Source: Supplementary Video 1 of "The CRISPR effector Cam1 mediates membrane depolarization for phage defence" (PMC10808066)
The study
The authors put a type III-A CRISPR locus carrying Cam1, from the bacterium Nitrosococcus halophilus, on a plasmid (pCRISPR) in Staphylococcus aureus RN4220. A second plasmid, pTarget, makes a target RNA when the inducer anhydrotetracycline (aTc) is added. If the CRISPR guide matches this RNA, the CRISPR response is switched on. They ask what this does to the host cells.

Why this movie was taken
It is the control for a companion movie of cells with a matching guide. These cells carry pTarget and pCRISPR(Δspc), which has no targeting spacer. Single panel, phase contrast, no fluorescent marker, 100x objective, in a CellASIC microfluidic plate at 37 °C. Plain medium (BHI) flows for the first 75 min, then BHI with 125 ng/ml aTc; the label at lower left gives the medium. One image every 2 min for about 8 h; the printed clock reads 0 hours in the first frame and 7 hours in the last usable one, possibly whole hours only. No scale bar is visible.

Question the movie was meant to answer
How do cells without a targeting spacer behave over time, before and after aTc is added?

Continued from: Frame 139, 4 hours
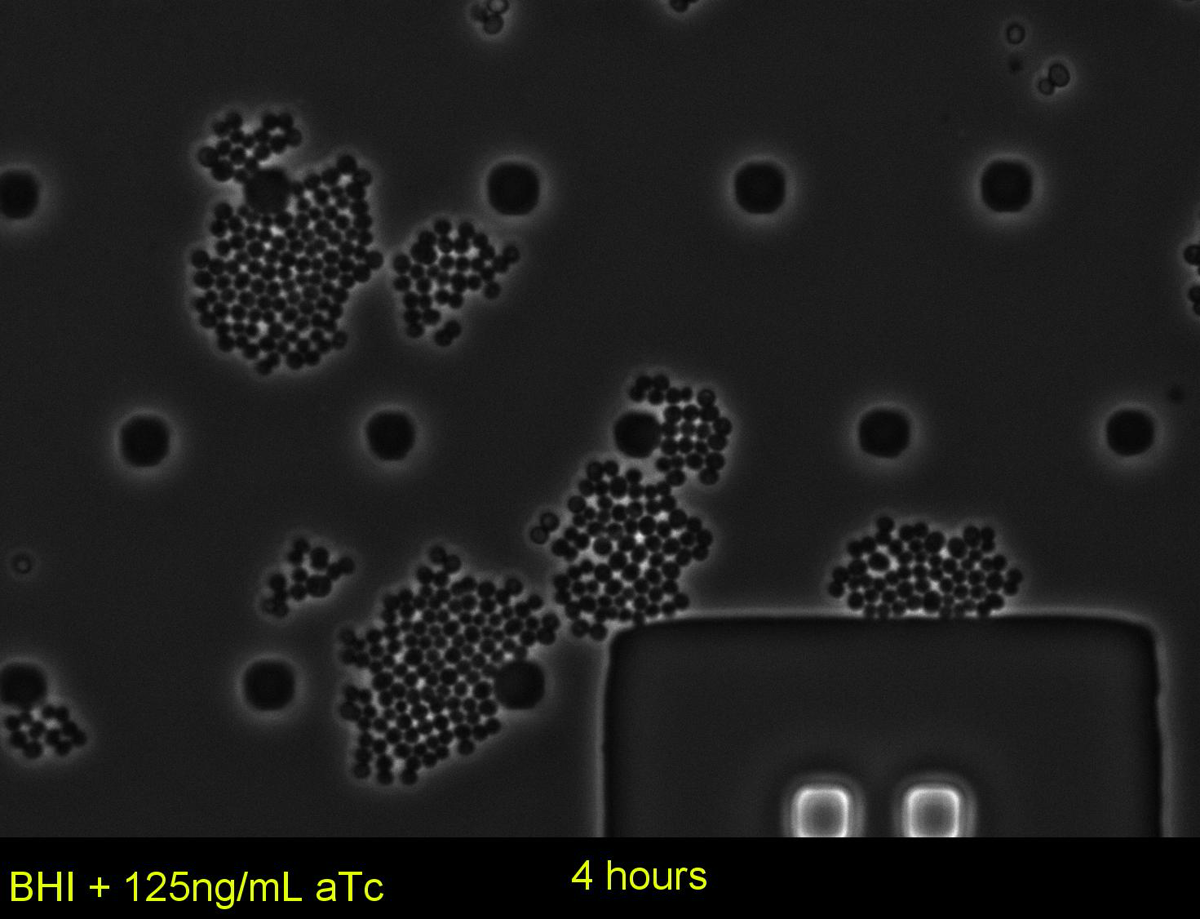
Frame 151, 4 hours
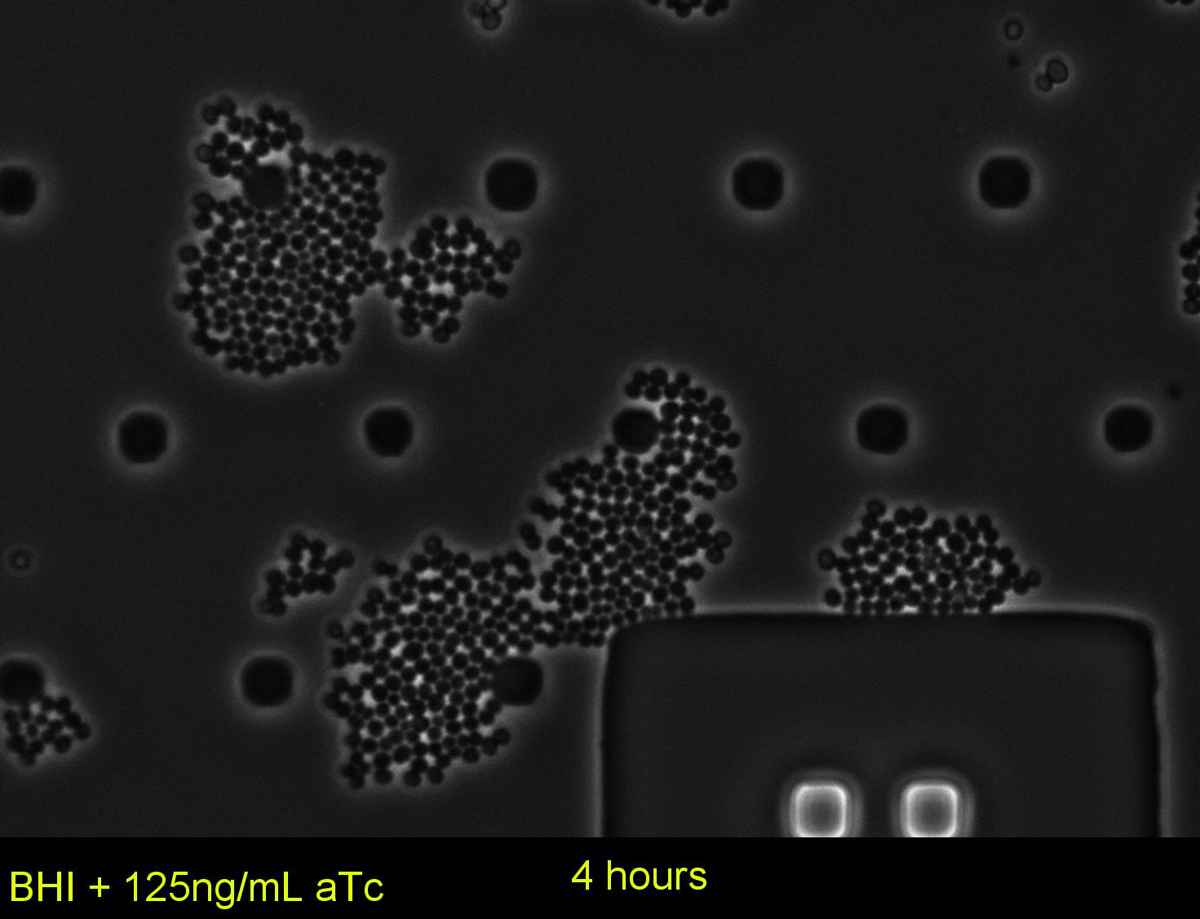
The cocci keep dividing some three and a half hours into aTc, and their lineages are now merging into continuous sheets. The lower-post and block-corner colonies close the narrow gap at the block's corner, and the block-corner colony fills in against the central-post group. The upper-post colony likewise pushes out to meet its neighbour. Growth also brings more cells into view at the upper and right edges. Touching colonies keep adding cells, so contact alone has not yet stopped division; flowing medium probably still supplies nutrients to these thin patches.

The pale pair beside the block-corner colony clarifies the earlier ambiguity. One cell moves back against the colony edge, leaving a single pale cell that lengthens and is then replaced, within about two minutes, by a dark doublet. That fits a living cell dividing slightly out of focus, or a tilted pair lying flat, rather than lysis. In the isolated group, a cell that has stayed much larger than its neighbours splits abruptly between two successive images, so unusual size can mean delayed division rather than death. The old pale cells near the upper edge remain undivided, and no lysis is evident, consistent with idle Cam1.

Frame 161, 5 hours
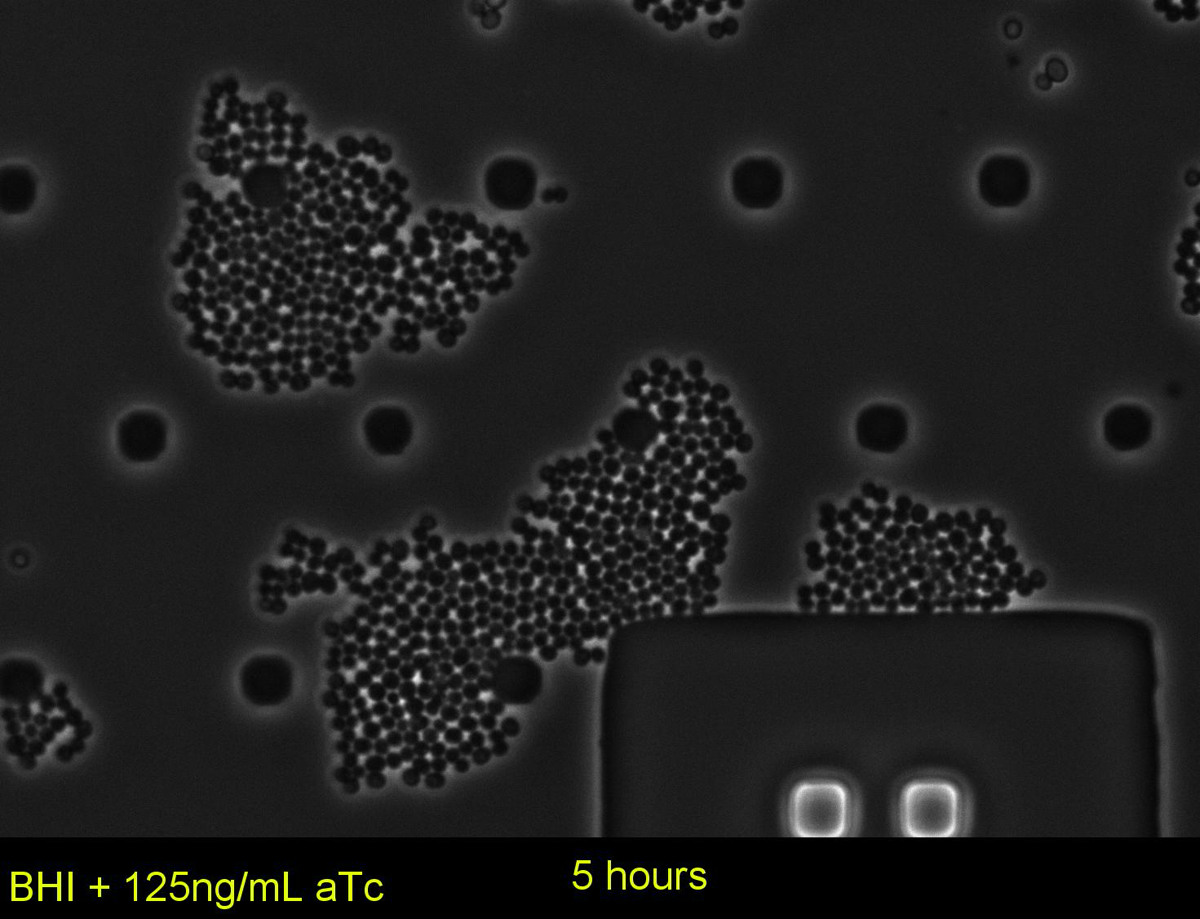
The cocci are still dividing about four hours into aTc, and colony expansion is now pushing separate lineages together. The upper-post colony and its neighbour, joined by a few cells before, now meet along a broad front as new cells fill the space between them. The small satellite beside the lower-post colony also becomes bridged to it. The wall colony spreads further along the wall. Because cells stay packed mostly in one layer, each division probably displaces neighbours toward free edges and gaps. Interior gaps open and close as the packing rearranges, with no clear cell loss.

A dark pair appears abruptly beside the post near the upper colonies, pivots, then stays. It was probably carried in by flow or shed from the adjacent colony, rather than grown in place.

No lysis wave or arrest is visible, again consistent with idle Cam1. The old pale cells near the upper edge remain undivided.

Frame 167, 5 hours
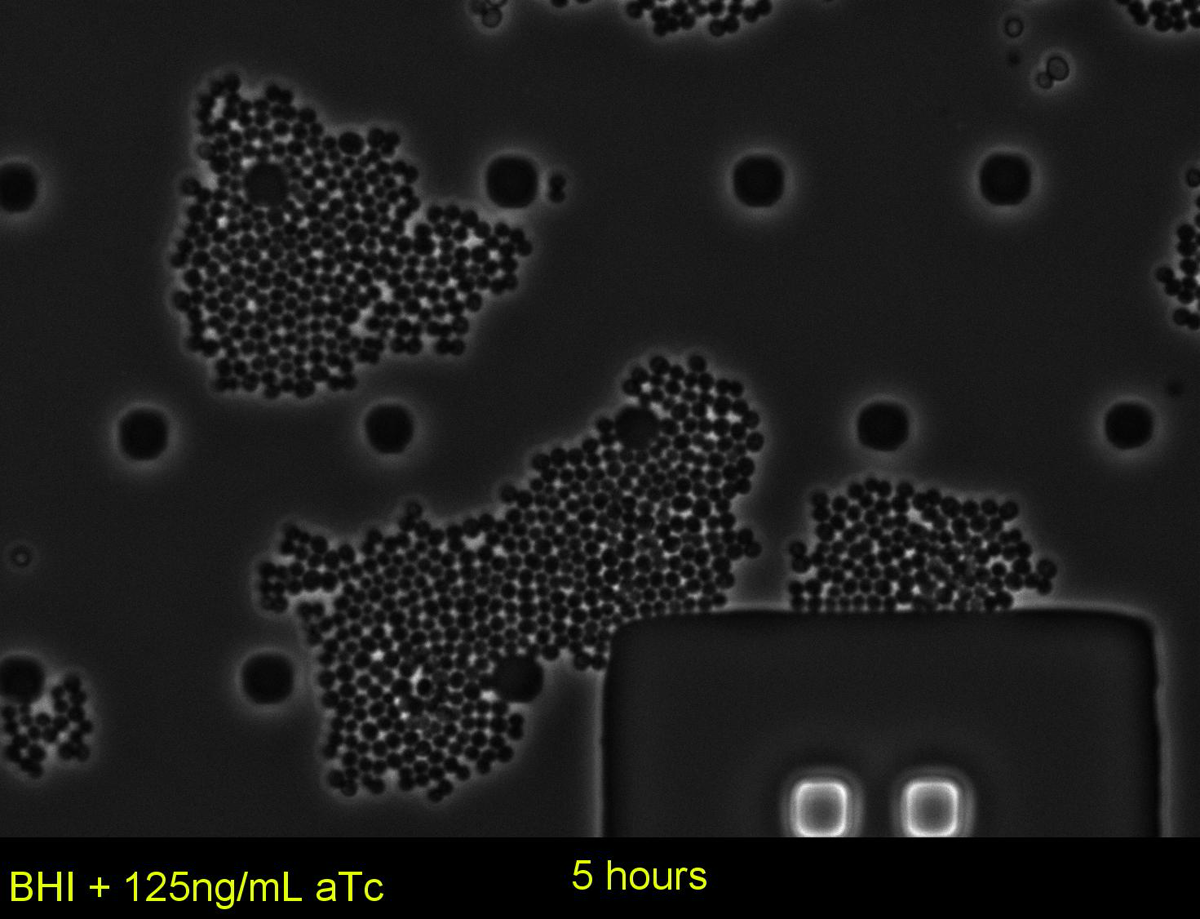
The cocci keep dividing a little over four hours into aTc, with no sign of arrest or lysis, so the control still behaves as expected if Cam1 stays idle without a matching guide. In about 12 minutes each colony gains only a modest number of cells, in line with the slow pace noted earlier.

The lineages now rearrange as crowded sheets. The merged colony pushes cells out at its free edge near the block and fills indentations along its upper side, while gaps close in one part of the sheet and open in another. A few interior cells look greyer and less distinct, probably because neighbours squeeze them slightly out of the focal plane; they do not fade into empty rings.

The pair beside the upper post rotates again without leaving, so it is loosely held rather than settled, as the last note implied. The old pale cells remain undivided.

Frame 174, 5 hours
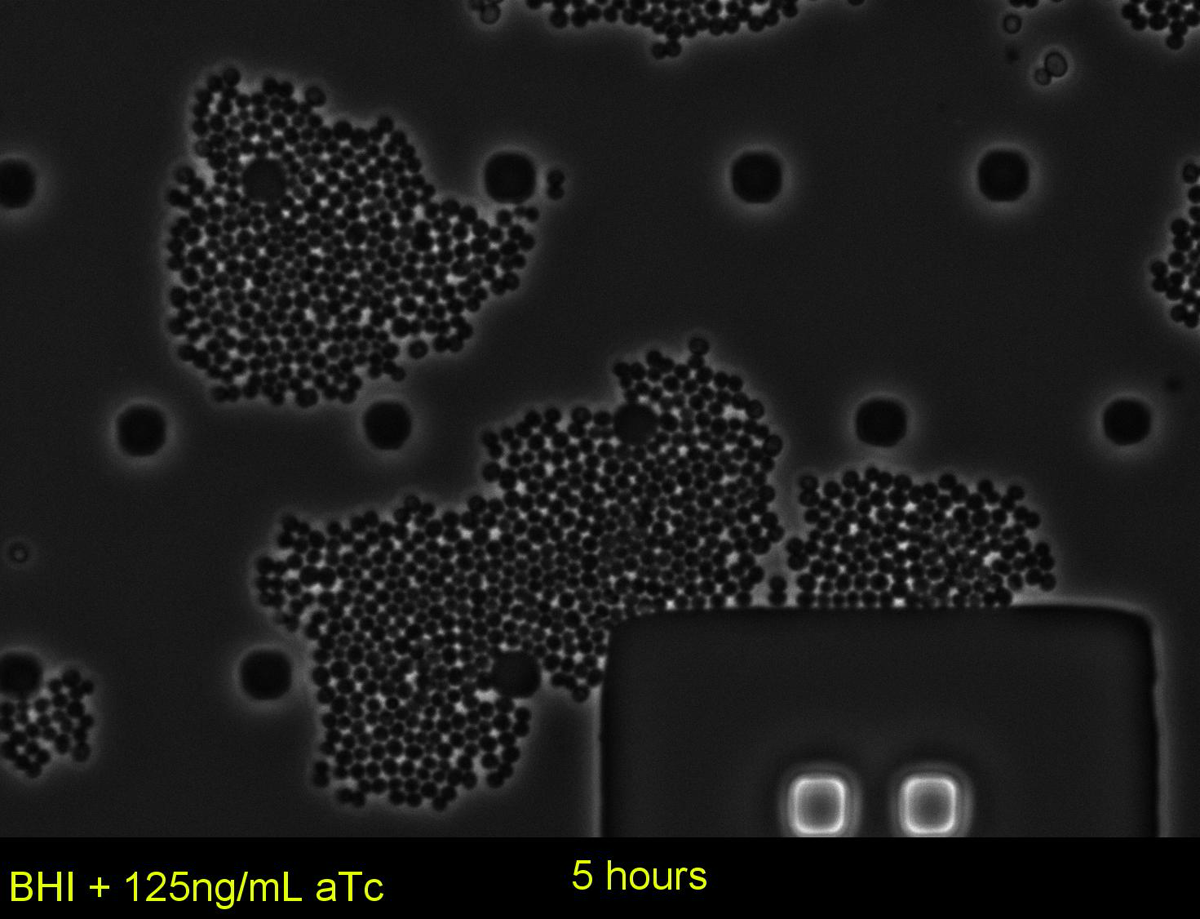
The cocci keep dividing about four and a half hours into aTc, and the pressure of that growth now moves whole groups of cells. Beside the central post, the merged colony's margin bulges outward over several frames as a broad shoulder. On the opposite flank it advances along the block and all but closes the gap to the wall colony, while other cells are squeezed down the block's side. Cells pushing on neighbours that still adhere probably drive this, since cocci cannot crawl. The group at the upper edge also spreads further into view.

Open spaces in the lower-post colony and in the upper merged colony fill in, again without obvious cell loss. Greyer cells become more noticeable in the crowded interior beside the central post, perhaps because compression tilts or lifts them. A few cells at free edges look pale-centred but keep intact outlines; defocus is likely, though early damage cannot be excluded.

The old pale cells remain undivided. No lysis wave or arrest appears, still consistent with idle Cam1.

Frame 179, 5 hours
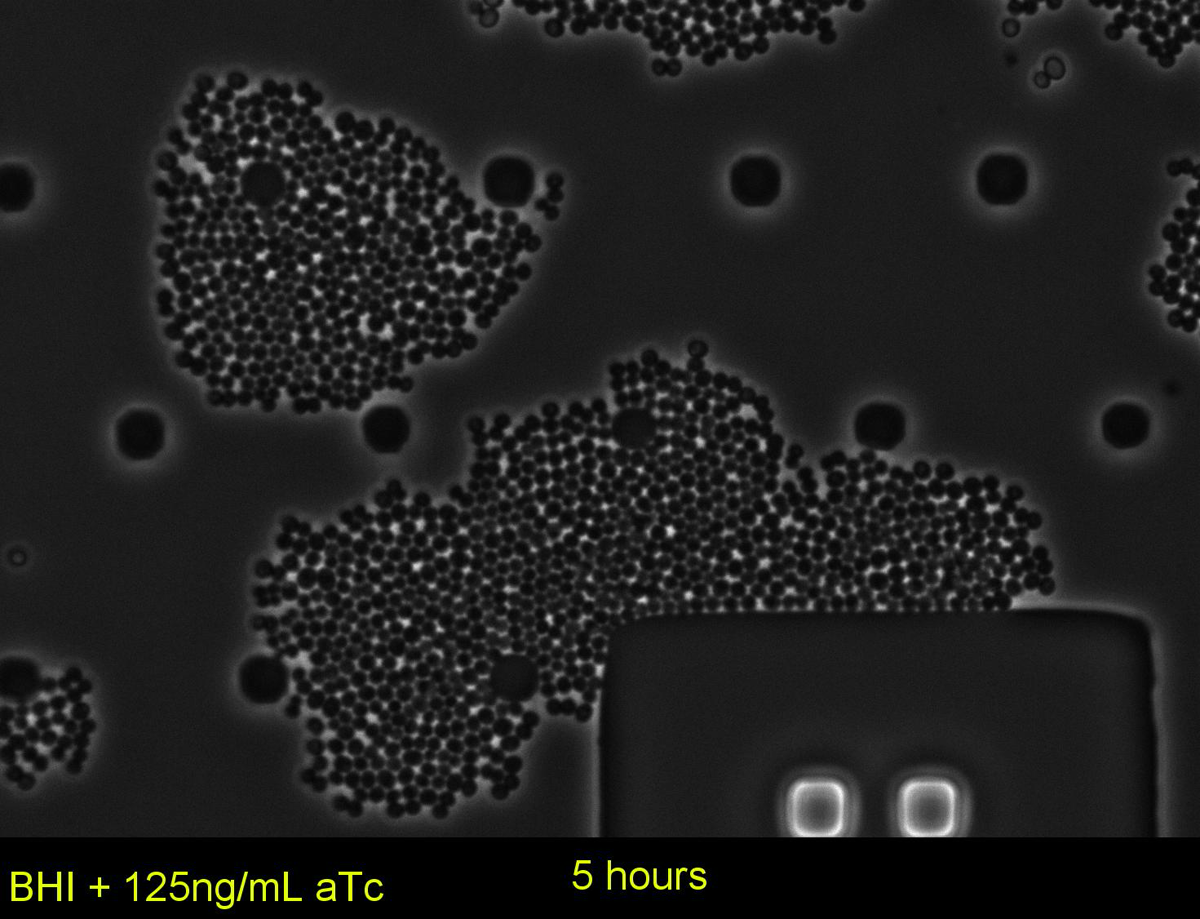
The cocci are still dividing about four and three-quarter hours into aTc, and the wall colony has now joined the merged colony. The last gap stays open for several minutes, then closes mostly within about two as cells shift into it; a notch at its outer end fills more slowly. That is too fast for division alone, so growth pressure probably built up until adhering cells slipped together. The wall colony also bulges toward the post above it while its far tip barely moves, as expected if cells yield toward free space.

The loose pair beside the upper post becomes four cells, but not by dividing. A doublet that had been perched on the margin of the adjacent colony leaves it and touches the loose pair within about two minutes. The colony's edge can therefore shed cells, probably because residual wall links break under pressure and flow. The original pair has not yet divided there. Elsewhere, the lower-post colony reaches the post at its flank.

The old pale cells remain undivided. Continued expansion without a lysis wave still fits idle Cam1.

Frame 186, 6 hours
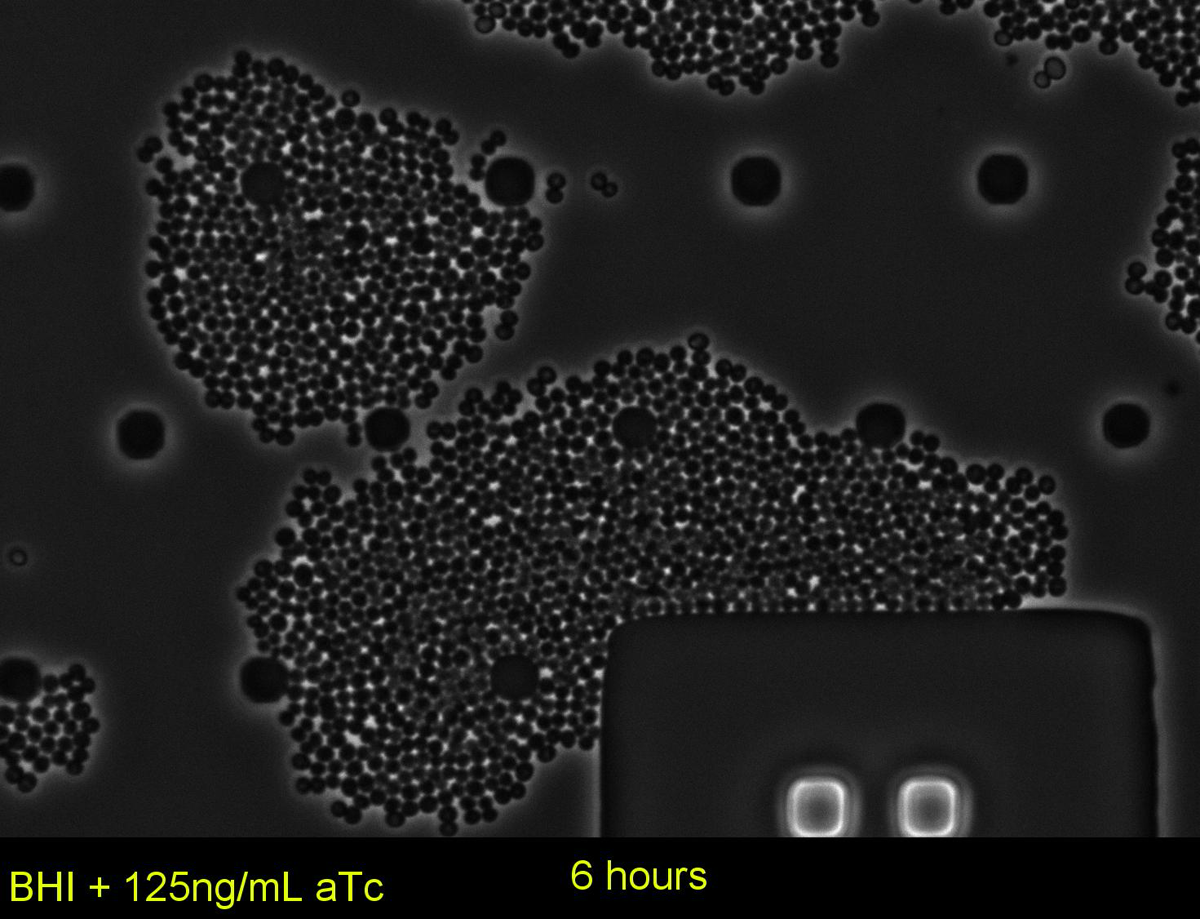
The cocci are still dividing nearly five hours into aTc, and crowding now pushes cells out at colony edges. The merged colony fills the notch on its upper flank and spreads around the post above the wall cells. Its opposite shoulder reaches the post below the upper colony, which touches that post from the other side. Only a narrow channel separates the two colonies, probably still carrying medium.

The four cells beside the upper post part again into the original pair and the shed doublet; the doublet drifts a few cell widths away and then holds its place. Contact between the two groups was evidently weaker than the bond within each. A short chain also emerges on that post's other side, probably squeezed from the colony.

Grey interior cells now appear in the upper colony beside its embedded post and spread among the wall cells. Compression probably lifts or tilts them; none visibly empties, though early damage remains possible. The upper-edge colony reaches the old pale single and pushes it along; neither it nor the swollen cell nearby divides. With no lysis wave, idle Cam1 remains the simplest reading.

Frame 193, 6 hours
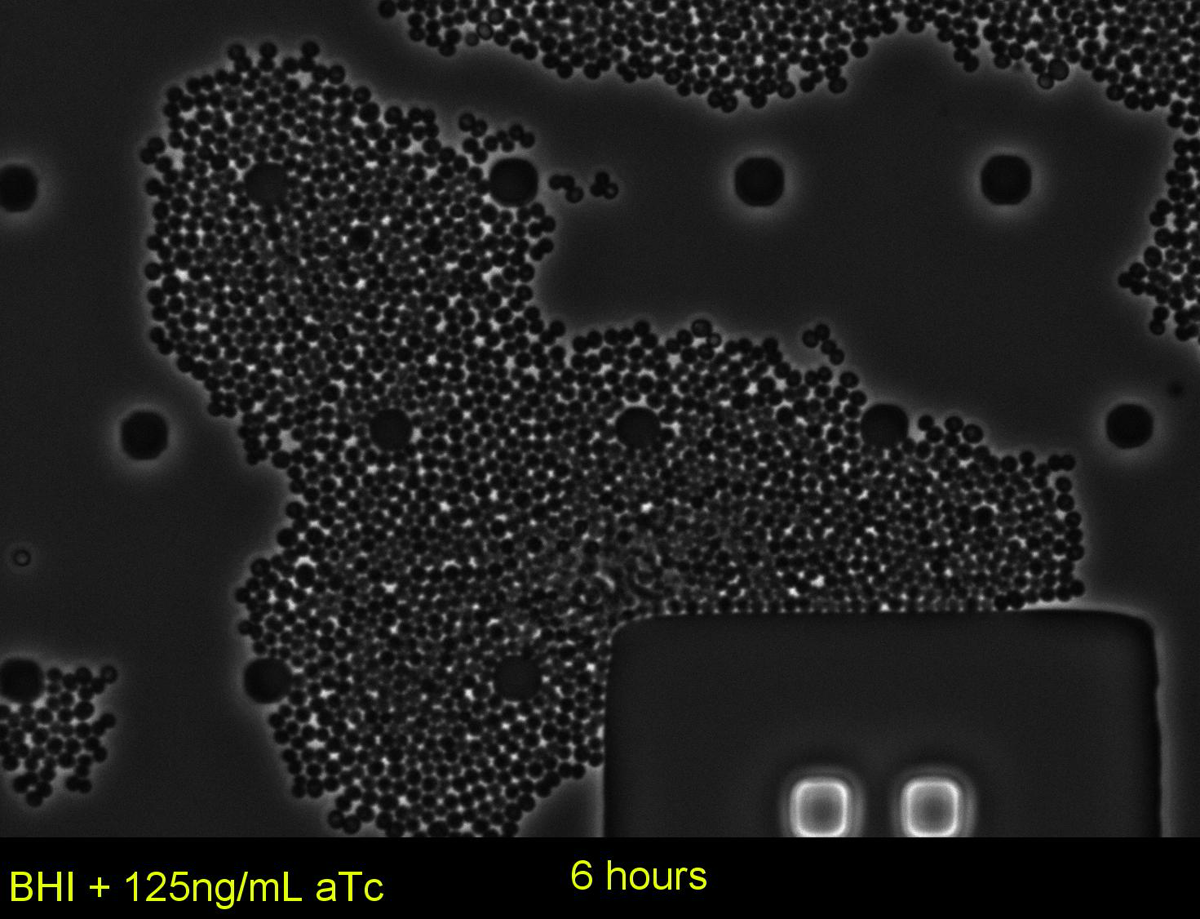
The cocci keep dividing just over five hours into aTc, and the upper and lower colonies now fuse into one sheet. A cell bridge first crosses the channel between them beside the post they both touch; the contact then widens over several frames until cells surround the post. Division supplies the pressure, while slipping of adhering cells probably speeds closure. Both loose pairs beside the upper post gain a cell without touching a colony, good evidence that they are alive and dividing.

Near the block's corner, crowded cells lose their crisp outlines and a blurred, swirled patch spreads. The confined layer is probably buckling, with cells pushed over one another or out of focus; this supports the earlier compression reading, though phase contrast cannot exclude local lysis. The sheet does not empty there.

The upper-edge colonies join and engulf both the old pale single and the pair with the swollen cell. Once surrounded, the swollen cell looks dark again, which argues that it kept its dense contents, though light scattered by its neighbours could add to the change. The later-arrived pale single near the opposite edge stays isolated and undivided. Continued expansion without a lysis wave still fits idle Cam1.

